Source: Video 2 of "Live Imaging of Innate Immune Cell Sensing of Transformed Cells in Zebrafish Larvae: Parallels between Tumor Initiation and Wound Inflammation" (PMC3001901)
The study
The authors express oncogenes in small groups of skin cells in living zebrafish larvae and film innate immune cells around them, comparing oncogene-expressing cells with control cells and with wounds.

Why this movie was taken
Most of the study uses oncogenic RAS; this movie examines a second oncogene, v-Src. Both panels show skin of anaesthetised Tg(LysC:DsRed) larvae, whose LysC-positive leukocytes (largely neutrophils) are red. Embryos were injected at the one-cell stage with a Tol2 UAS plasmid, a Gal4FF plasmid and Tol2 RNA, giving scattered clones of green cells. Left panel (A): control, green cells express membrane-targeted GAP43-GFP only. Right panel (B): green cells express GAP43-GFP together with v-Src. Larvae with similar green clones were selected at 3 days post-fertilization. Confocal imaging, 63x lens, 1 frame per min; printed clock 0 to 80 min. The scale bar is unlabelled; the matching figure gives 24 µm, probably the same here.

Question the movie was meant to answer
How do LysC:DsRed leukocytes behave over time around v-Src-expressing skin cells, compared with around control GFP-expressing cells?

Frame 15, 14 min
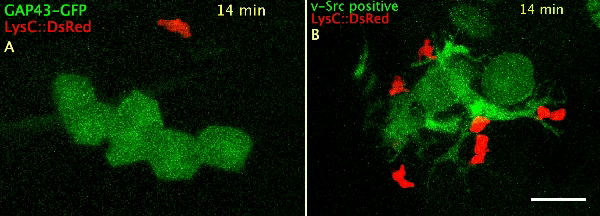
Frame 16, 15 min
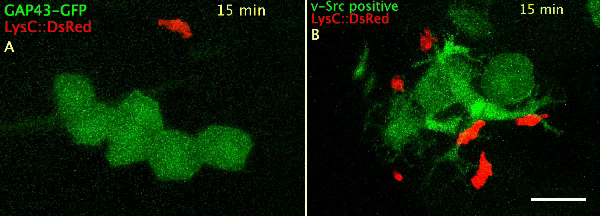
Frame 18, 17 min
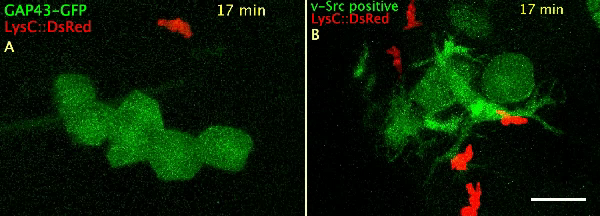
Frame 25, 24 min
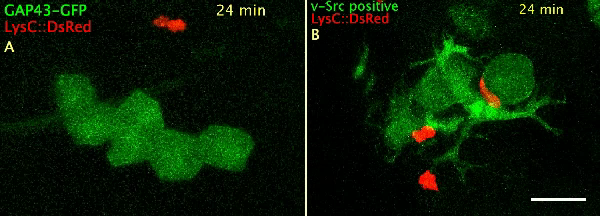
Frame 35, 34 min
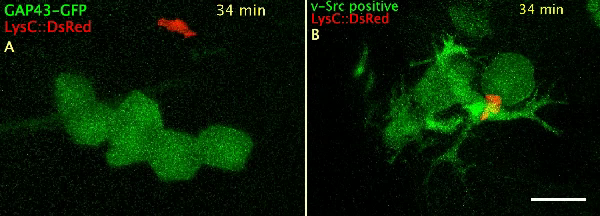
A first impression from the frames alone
Different leukocytes use the same few-micrometre site on the v-Src process, possibly a crossing portal. Leukocytes lie over nearly the same spot beside the brightest GFP patch at 13, 20, 34, 38, 50-54, 57 and 73-74 min. At least two individuals are involved: the one probing at 13 min slides off while a separate cell comes in along the process and crosses at 20-21 min. At 74 min a leukocyte stretches across at the same place and enters the gap by 76 min. Broad attraction to the clone would not by itself predict such a small reused site. A persistent junctional opening, a local adhesive patch or a focal attractant source are guesses. One long-staying cell supplies much of the overlap, so visits must be counted per individual.

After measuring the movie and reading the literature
One lingering immune cell, not a shared portal
A spot on a v-Src-expressing skin cell that seemed to be used by several immune cells is almost wholly the work of one immune cell, which stayed within a few micrometres of it for about 54 minutes while other cells mostly passed elsewhere.

The first reader saw leukocytes over one short stretch of a v-Src cell's arm at many times and wondered whether different cells share a crossing portal. No test of an opening is possible here: the movie is flattened and carries no junction, matrix or peroxide label. What can be tested is whose overlap it is.

The overlap is real. The clone drifts by no more than half a pixel, and a leukocyte lies within about 4 um of the spot in 54 of 81 frames, more than at any of 155 sampled points on the clone border. But 51 of those 54 frames belong to one leukocyte. It arrives along the arm from the right, reaches the spot at 20 min and remains until 74 min: into the gap beside the rounded green cell, out again, rounded up against the arm, in, back, and finally through and away. Its edge is never more than 5.9 um from the centre. Automatic linking confirms one unmerged cell through 56 min; later merges are bridged by its small, compact outline (227 px before, 211 px after, neighbours at 73 frames 378 and 451 px).

One other leukocyte touches the spot, at 12-14 min, and leaves without crossing. With the long-stayer removed the site is ordinary: 5 frames and 2 bouts against a border median of 6 and 3, across thresholds. No other leukocyte stays at any tested point for more than 8 frames unbroken; this one stays 42. Two that shared its gap left by other routes. The reader's own refutation, nearly all overlap from one leukocyte, is met.

Two measurements lean the other way. This cell's ten arm-straddling frames fall within 2.3 um, and once it returned to the spot after moving a few micrometres off. A local passage or patch is therefore not excluded, but repeats by one cell that barely left are not independent evidence, and none of it shows sharing.

What remains is one leukocyte in long contact with one v-Src clone. Why it stays is untested. The source paper describes such contacts, often over 2 h, for V12RAS cells (Fig 5) and shows this clone only as recruitment (Fig 1Ci). In its Video S11, leukocytes return to a peroxide-pulsing V12RAS doublet, but at the scale of whole cells. Portals near pre-neoplastic skin cells, 1-4 um matrix holes, were later shown directly (PMC6581915). A shared portal is not supported.

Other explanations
1) Fixed passage shared by different leukocytes (about 6%). For: P's 10 straddling frames span only 2.3 um; one other cell pokes a tip there at 13 min. Against: 0 other cells shown crossing there; two from the gap left by other routes. P barely left, so its repeat passages are not independent.
2) Focal attractant or adhesive patch (about 4%). For: a 42-frame unbroken stay beside the brightest GFP; in Video S11 neutrophils do gather at an H2O2-pulsing doublet. Against: other cells do not accumulate here (5 frames against a border median of 6). No H2O2 was imaged in this movie.
3) Identity swap in the merges, making the 74 min crossing a second cell (about 10%, overlapping the others). For: the blobs fuse. Against: the compact 211 px, solidity 0.96 blob at frame 73 matches P before the merges and not its neighbours (378 and 451 px). Even then, frames 21-57 are one unmerged cell.
4) Projection: P passes over or under an arm at another depth with no opening. Compatible with the best explanation; not testable in a flattened movie.
5) Drift, bleed-through, repeated frames: excluded (drift at most 0.5 px; red 11 with green 184 at the site before any cell).

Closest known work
PMC3001901 (source, opened): prolonged probing contact of leukocytes with V12RAS cells, which is what P does on a v-Src clone; does not single out this cell or site.
PMC6581915 (opened by keyword): immune cells reach pre-neoplastic zebrafish skin cells through pre-existing 1-4 um matrix holes; macrophage traverses take 5-30 min. This already establishes portals near clones, with a matrix label; our movie has no matrix label and one crossing cell.
PMC8437435 (opened by keyword): endothelial junctional protrusions as neutrophil hotspots; a different barrier.
PMC10407253 and PMC6456621 (not opened, abstracts only): reused or preferred endothelial exit sites.
Left as new: only that one leukocyte did this for about 54 min on one v-Src clone, a small extension of the V12RAS description.

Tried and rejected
Counting all DsRed at the site makes it the hottest place, but one cell drives it. Removing P leaves an ordinary border point. A kymograph along the arm spreads most non-P contact over x 195-240. Thresholds and radii varied: non-P contact stays at 2-6 frames. Automatic linking was run against the manual seeds: agrees where cells are not merged. Drift, dimming, bleed-through and clipping checked. The border test has few non-P events, so it shows no enrichment rather than avoidance. Correction: an earlier draft mislabelled file s013 as Video S13; it is Video S11.

